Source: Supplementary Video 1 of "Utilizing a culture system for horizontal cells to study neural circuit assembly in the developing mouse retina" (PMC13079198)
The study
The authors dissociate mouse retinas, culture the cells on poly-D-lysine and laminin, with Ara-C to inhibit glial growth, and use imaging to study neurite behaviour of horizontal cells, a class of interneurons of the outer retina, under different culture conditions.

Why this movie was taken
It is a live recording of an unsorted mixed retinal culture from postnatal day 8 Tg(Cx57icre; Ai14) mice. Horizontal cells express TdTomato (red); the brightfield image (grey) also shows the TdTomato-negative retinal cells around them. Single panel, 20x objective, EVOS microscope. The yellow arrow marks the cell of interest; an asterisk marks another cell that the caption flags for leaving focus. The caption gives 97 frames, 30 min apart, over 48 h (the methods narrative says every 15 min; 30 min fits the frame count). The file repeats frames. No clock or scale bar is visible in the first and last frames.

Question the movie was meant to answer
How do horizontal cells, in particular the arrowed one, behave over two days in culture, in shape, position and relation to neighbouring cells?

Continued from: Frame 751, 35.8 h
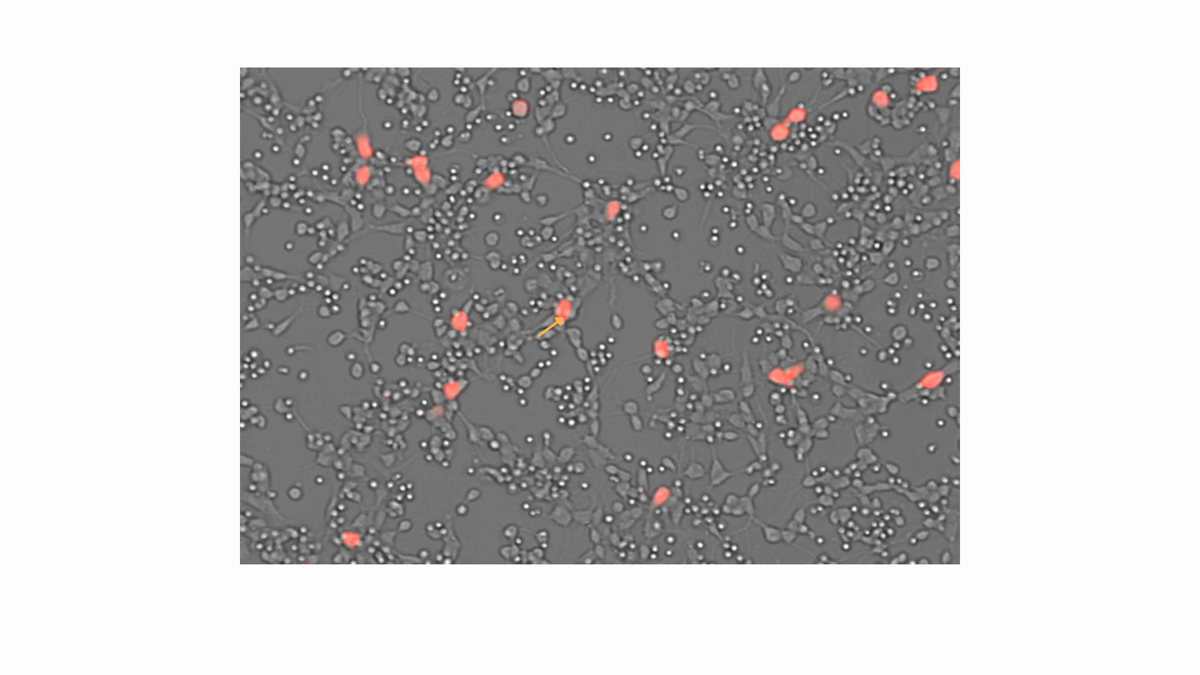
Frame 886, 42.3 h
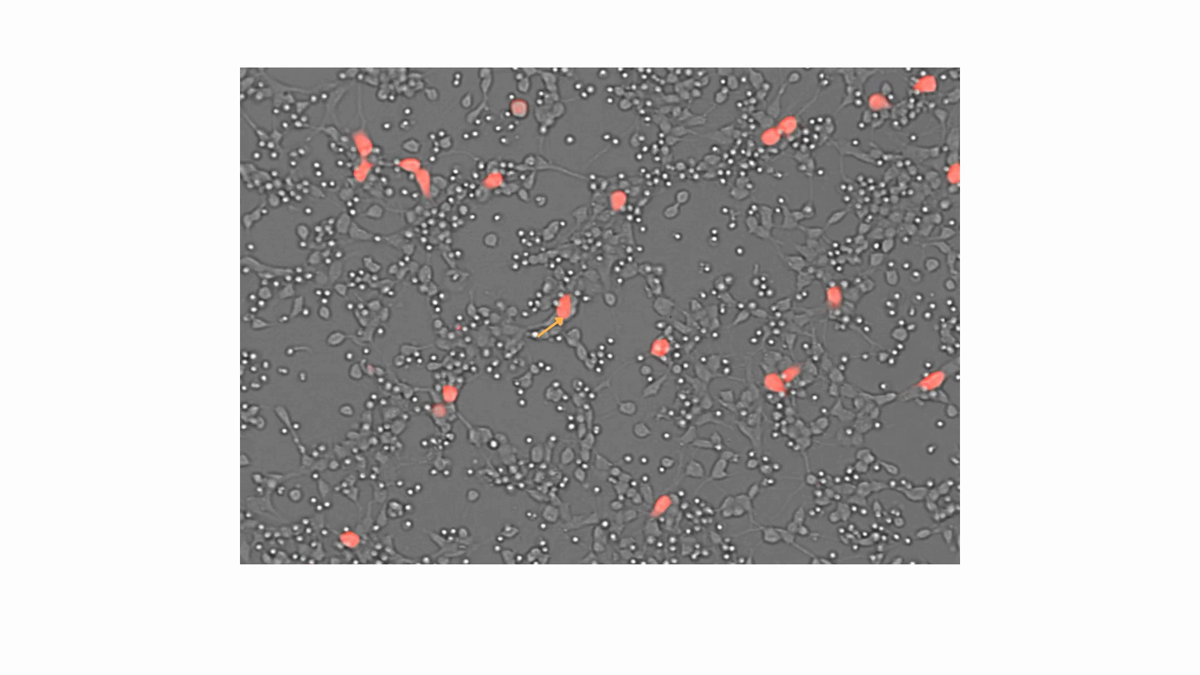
The horizontal-cell population is still losing members, so the lull I described at 35.8 h was temporary. The labelled cell left of the arrowed one draws in its angular outline and becomes round by 38-39 h, then is gone by 40 h, leaving only a tiny TdTomato-positive speck. Retraction before loss fits failing adhesion, and the residue, if it is a cell fragment, favours breakup over simple floating away; no death marker confirms this.

The closely packed horizontal cells keep remodelling. The bright mass up and left of the arrowed cell draws out into two elongated bodies, still close together, and from about 40 h one of them tapers into a faint strand toward the pair further left. The pair right of the arrowed cell again shows two distinguishable somata. This argues against fusion and suggests that adhesion and traction remain in flux.

The arrowed cell stays anchored and lengthens again, from about 1.2 to 1.6 times its width, without a resolvable neurite. Nearby, an unlabelled cell hanging from the cluster above by a long process is suddenly drawn up to that cluster and rounds between 40.5 and 40.9 h, as if a stretched process recoiled. The arrowed cell keeps its shape through this, so that shape probably does not depend on that neighbour's pull.

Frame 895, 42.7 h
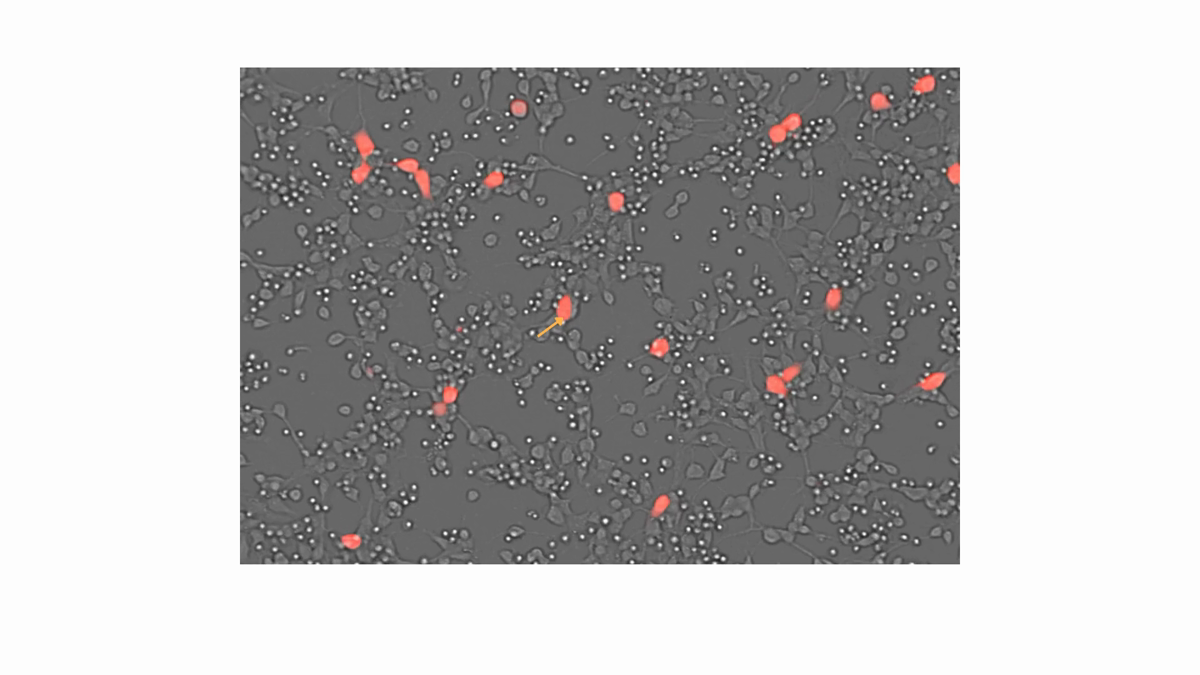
The horizontal cells are holding their arrangement over what is probably a single recording step, with no labelled cell lost. The arrowed cell stays anchored among the same small neighbours. Its outline looks slightly smoother, but its long axis is unchanged and no neurite is resolvable, so its polarity is being maintained rather than converted into outgrowth.

The two elongated bodies up and left of it remain distinct and touching, as does the pair to its right, so the separation described at 42.3 h was not momentary. The abutting pair near the upper right shifts slightly as a unit while nearby labelled cells barely move. This could reflect adhesion between the two somata or a shared pull from the unlabelled cells around them, but the step is too small to separate these.

The tiny TdTomato-positive speck left by the lost cell persists in place, so it is probably a fragment stuck to the substrate or to neighbouring cells.

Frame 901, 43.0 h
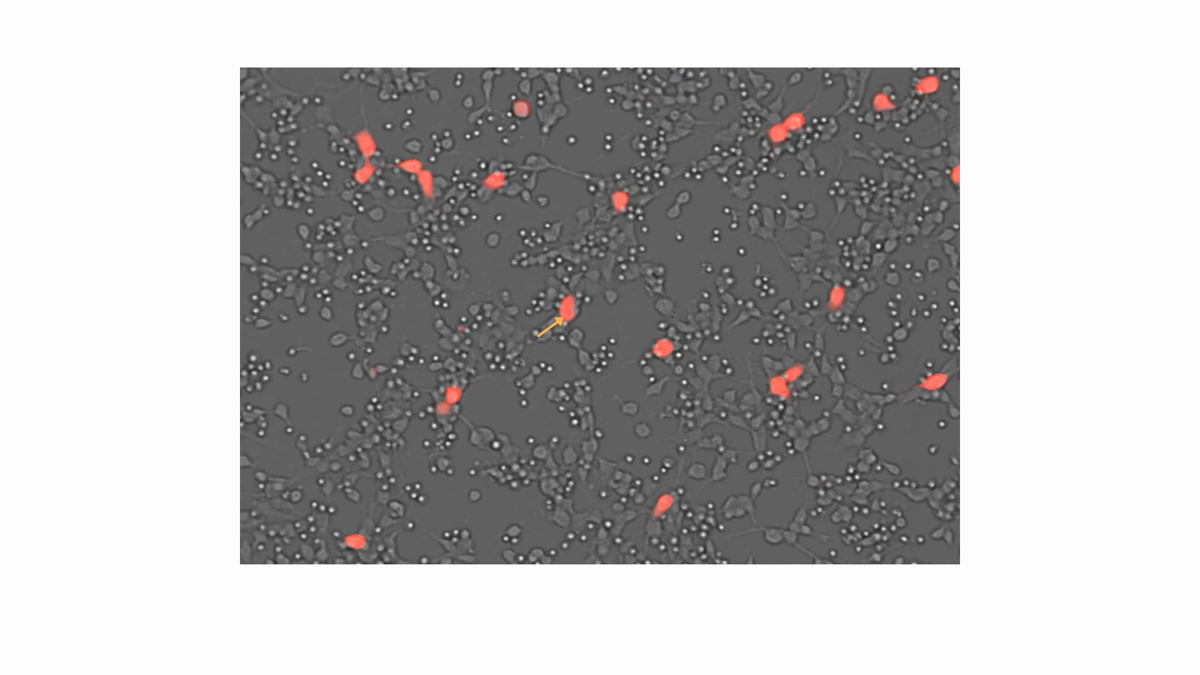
The surviving horizontal cells are adjusting their outlines while staying anchored, and none is lost over this single recording step. Almost everything shifts together, including the small refractile bodies, so this is field movement and not crawling. The cells change shape differently: the one right of the arrowed cell rounds up, while the labelled cell up and right of that lengthens and tapers at its lower end. In the pair below it, the larger soma becomes more angular. Opposite changes in nearby cells argue against focus alone, and probably reflect local actin protrusion and actomyosin contraction at individual adhesions.

The cell near the right edge keeps a short, tapered extension toward an unlabelled strand, perhaps a stubby process or a stretched attachment. The arrowed cell stays elongated without a resolvable neurite.

The abutting pair near the upper right does not continue its separate shift, so my suggestion of a shared pull at 42.7 h gains no support.

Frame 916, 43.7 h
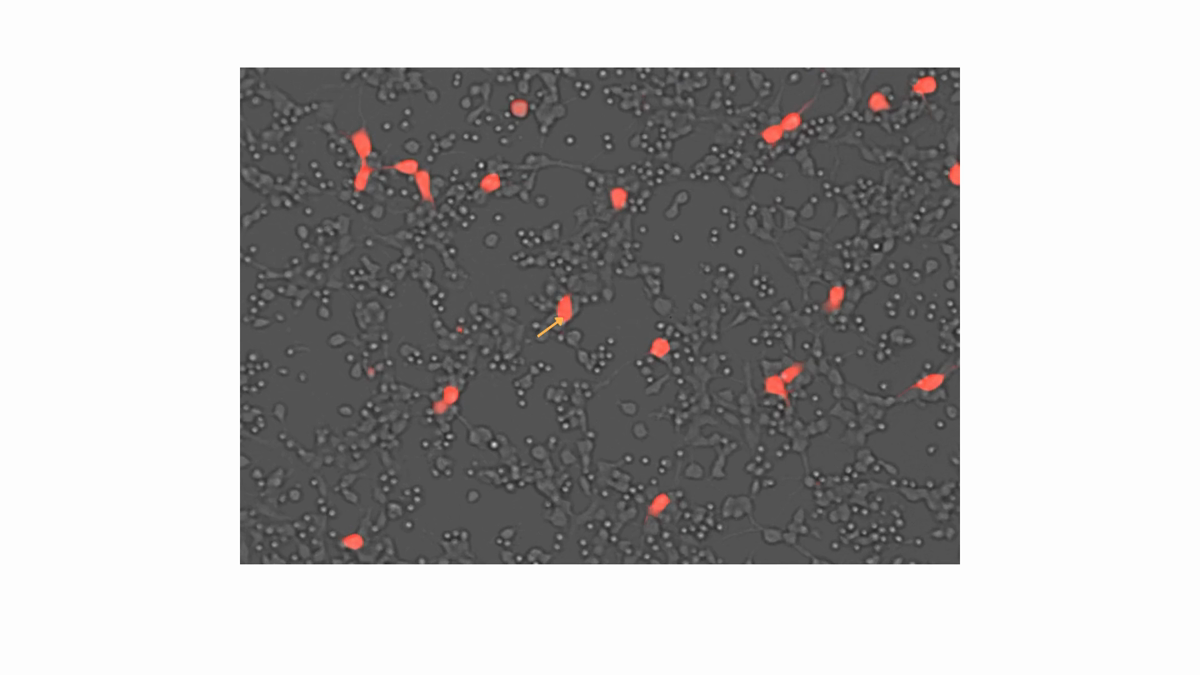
Several horizontal cells prove to carry thin TdTomato-positive processes. A fine strand links the pair up and left of the arrowed cell to the two elongated bodies beside it, another runs outward from the abutting pair near the upper right, and the cell near the right edge tapers at both ends. The linking strand was already faint at 40-43 h. The brightfield image has been darkening since 42.3 h while TdTomato is shown more strongly, so part of this is better detection. In the study's second recording, thin processes are likewise visible in brightfield before TdTomato shows in them. Over this interval, however, an unpaired soma gains only about a tenth in signal while the strands gain several-fold, so a focus change, or real thickening and extension, probably adds to it.

Such strands could be regrown neurites or tethers drawn out as touching somata pulled apart. Either could carry the tension I inferred between labelled cells, but a link does not show a synapse or coupling. The arrowed cell still shows no neurite, only a tapered upper end; since thin processes are only now becoming detectable, its lack of one earlier is weak evidence. No labelled cell is lost.

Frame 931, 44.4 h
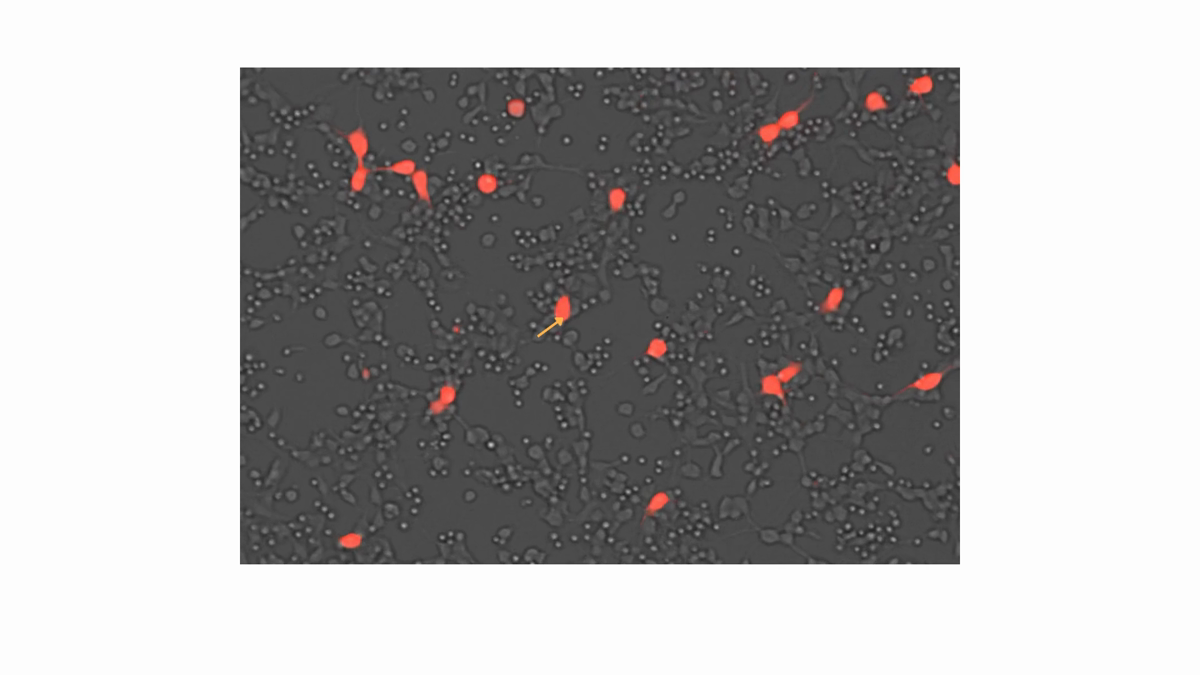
One horizontal cell is letting go of its shape while most of the others keep theirs. The single labelled cell up and left of the arrowed one, angular at 43.7 h, is now almost perfectly round and still bright. Its neighbours keep their outlines, so focus is unlikely to explain it. Rounding suggests that adhesions have released and cortical actomyosin tension now dominates. The cell lost by 40 h rounded first too, so this may precede detachment or death, but the change could also reverse.

The fine strand linking the two pairs further left persists, as do the process running outward from the abutting upper-right pair and the tapers of the cell near the right edge. Their persistence supports real, attached processes, though not whether they are neurites or tethers. The cell right of the arrowed one draws a corner into a short point, probably a local adhesion or small protrusion.

The arrowed cell stays anchored and tapered, with no resolvable neurite. No labelled cell is lost.

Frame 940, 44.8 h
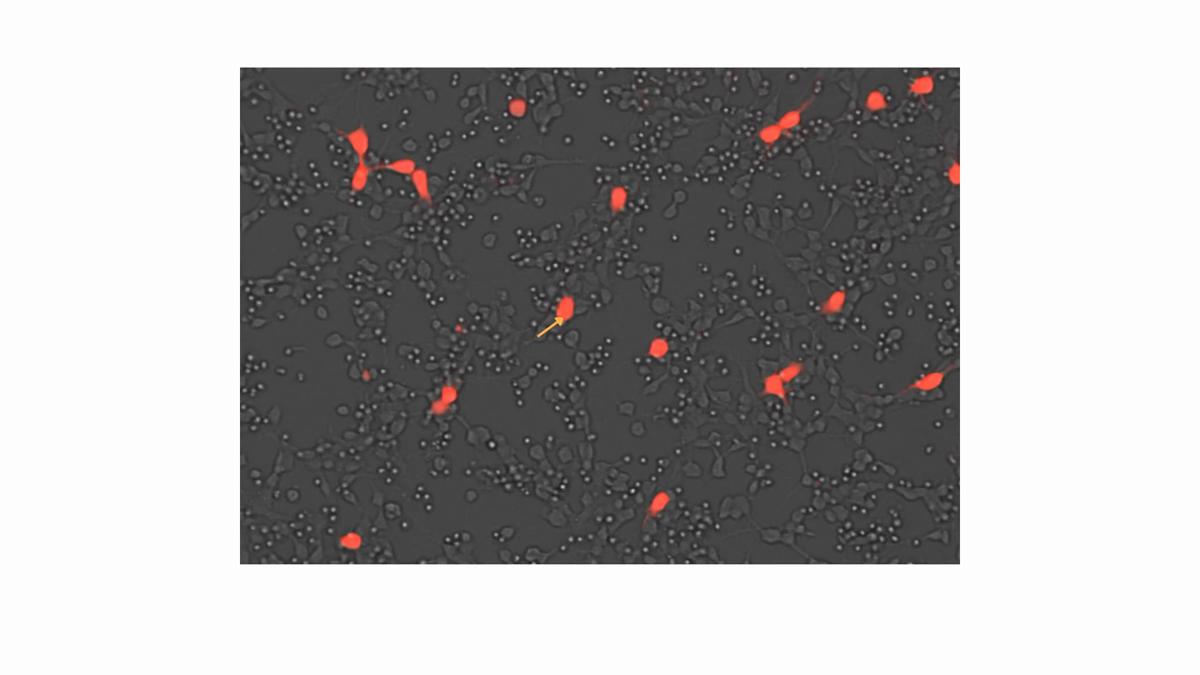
The horizontal cell that rounded up by 44.4 h, up and left of the arrowed one, is gone within a single recording step, so its rounding was an early stage of loss and not a reversible contraction. Labelled cells around it stay bright and sharp, which rules out a general focus change. Only faint, scattered TdTomato remains among the small unlabelled cells where it sat. A faint spot lay beside the soma before it was lost, so part of this residue is probably a torn process. That fits adhesion failing and the soma floating off; bursting would also release the soluble reporter quickly. No death marker separates the two. As with the cell lost by 40 h, the unlabelled neighbours largely stay put, so the failure looks local to the cell.

The arrowed cell stays anchored, but its upper end is blunter, and the cell to its right loses most of its short point, so that protrusion was transient. The strand joining the two pairs further left persists. The arrowed cell has no clear process at its tip, but a very faint, broken trail of TdTomato now shows in the cell cluster above it; which labelled cell it belongs to cannot yet be told.

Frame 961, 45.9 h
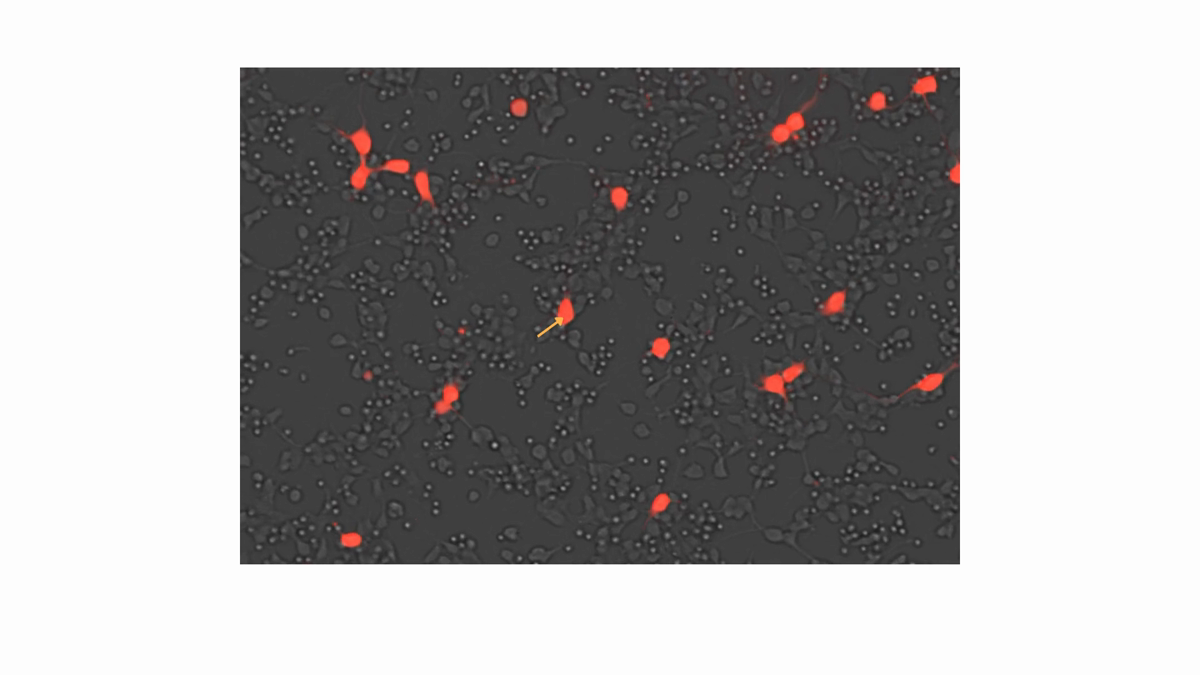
The surviving horizontal cells show longer thin processes than I could trace before, and the arrowed cell now joins them. A short TdTomato-positive spike stands on its sharpened upper end from about 45.2 h, and beyond it the faint trail runs up through the unlabelled cluster toward the labelled cell above, which sends a thin process down the same way. The two may meet, but single threads cannot be followed through the cluster. The tip brightens several-fold while a neighbouring soma keeps the same signal, so the display change does not explain it; outgrowth or a small focus shift could.

The cell near the right edge has a taper that continues as a fine thread along the unlabelled strand beside it and reaches toward the labelled pair further left. Extension along a neighbouring cell's surface is plausible.

In the abutting upper-right pair, the lower soma stays oval to 45.7 h and is rounder by 45.9 h, while its partner keeps its outward process. This suggests local contraction or weakened adhesion, possibly reversible. Further left, the two elongated bodies separate as the inner one draws toward the pair it is tethered to, consistent with tension along that link. No labelled cell is lost.

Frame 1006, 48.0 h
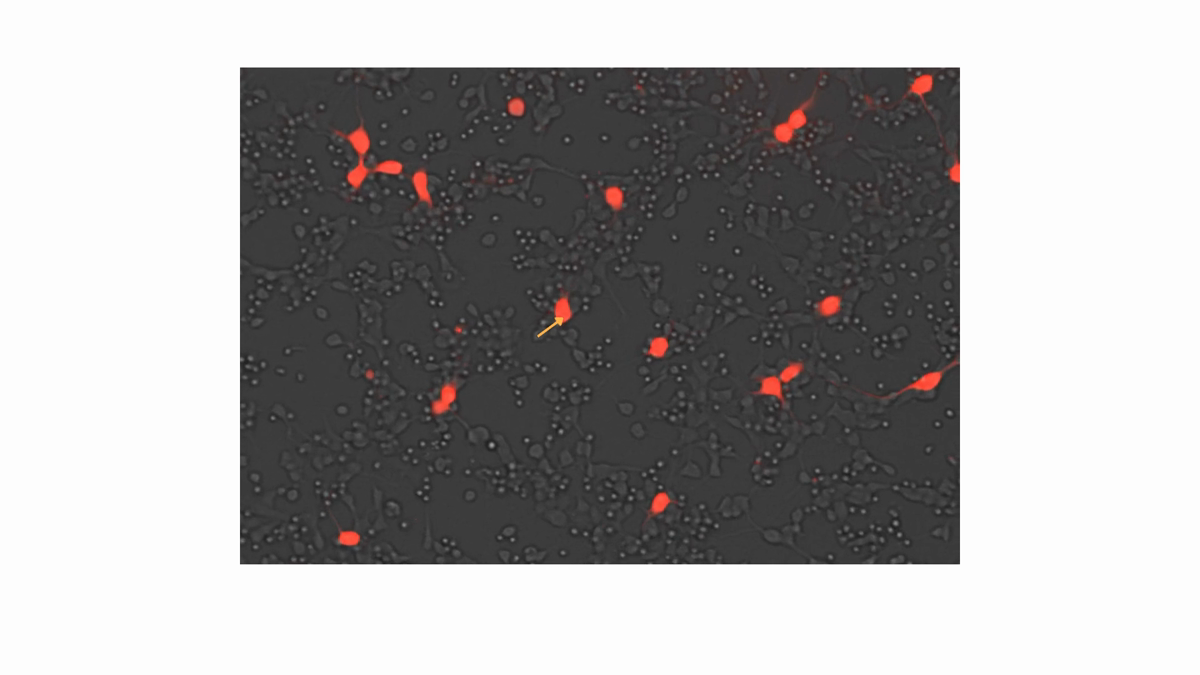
The horizontal cells end the recording still losing members, while most survivors hold thin processes. Of the two labelled cells nearest the upper right corner, the inner one is round and slightly fuller at 46.6 h, then gone by 47.3 h, leaving faint TdTomato specks. This again fits adhesion failure or rupture. Its outer neighbour keeps a curved thread toward the vacated site and another reaching toward the labelled cell at the right edge. Both were faintly present at 45.9 h, so they are clearer now rather than newly grown. Their persistence after the loss suggests they belong to the survivor and are not simply tethers to the lost soma.

Rounding does not always lead to prompt loss: the lower soma of the abutting pair stays round and attached to 48.0 h, with fine threads around it. The single cell below that pair becomes more oval. The lower right-edge cell's thread now spans most of the way to the labelled pair on its left.

The arrowed cell finishes anchored and tapered, with a spike shorter than its soma at its upper tip and the faint trail still running through the cluster above. Over two days it survived, polarised and put out at most short or very thin processes, less developed than the longest ones on other horizontal cells.

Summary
Dissociated retinal horizontal cells must re-attach, spread and rebuild processes without tissue layers. Integrin binding to laminin, actin protrusion and actomyosin contraction probably drive this. TdTomato marks lineage, not activity. At 0.0 h labelled cells were rounded, without resolvable neurites. By about 5 h some became oblong as unlabelled cells spread, then gathered into strands. Labelled cells dropped from roughly 34 to 20 in view; twelve disappeared inside the field, eight of them by 16.5 h and the rest sporadically to 47 h, while a few at the margins may simply have left it. The asterisked cell disappeared between 8 and 9 h. From 23 to 36 h several survivors drew together; some pairs abutted, then partly separated by 42 h. A labelled taper appeared on one cell at 33-34 h and a linking strand from about 40 h, but most thin processes became traceable only after 43 h, when brightfield darkened and TdTomato was shown more strongly. Their late appearance is therefore not a reliable time of outgrowth. TdTomato also brightened from about 7 to 30 h, perhaps through accumulation, though display scaling may contribute. Small refractile bodies multiplied, probably from dying cells.

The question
The movie answers partly. The arrowed cell survived 48 h almost in place, and its polarity came and went: round at 0.0 h, broad at 11.2 h, narrowed toward cells above it by 16-17 h, nearly round at 21.5-22.3 h, elongated from 24 h, rounder again at 31-34 h, then elongated and tapered to the end, with a brief blunting at 44.8 h. From about 45 h it carried a short spike at its upper tip, and a faint labelled trail ran through the cluster above toward another horizontal cell. Its small neighbours changed, and its soma did not pair with another labelled cell. Other horizontal cells behaved differently: some vanished, some approached labelled neighbours, and some bore long processes by 48.0 h. Low magnification, sparse sampling, changing focus and display leave the start of outgrowth, synapses, gap-junction coupling and causes of loss unresolved.

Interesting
Several cells rounded before disappearing, leaving labelled specks (by 40 h, 44.8 h and 47.3 h). This could be adhesion failure or death with rupture. The sequence is clear, the cause uncertain; one rounded cell persisted to 48.0 h. Annexin V, a caspase reporter and a membrane-impermeant dye would separate these, with varied laminin testing adhesion.

Labelled somata approached and abutted, although horizontal cells in the retina use MEGF10 and MEGF11 to space themselves [PMC4204463]. Attraction, tension or weakened repulsion might explain this. I am confident of the approaches, but not that they exceed chance. Compare tracks with randomised positions, Megf10/11 mutants and sparser cultures; laser-cut the links to test tension.

Several late threads ran toward other horizontal cells: the right-edge cell's followed an unlabelled strand toward a labelled pair, and the arrowed cell's trail pointed at the labelled cell above. The study's second recording also ends with a process joining two horizontal cells. The threads are real; whether horizontal cells or the unlabelled cells between them guide growth is a guess. Constant display settings, higher resolution, axon, dendrite and Müller glia markers, and sorted cultures with selected cell types added back could test it.

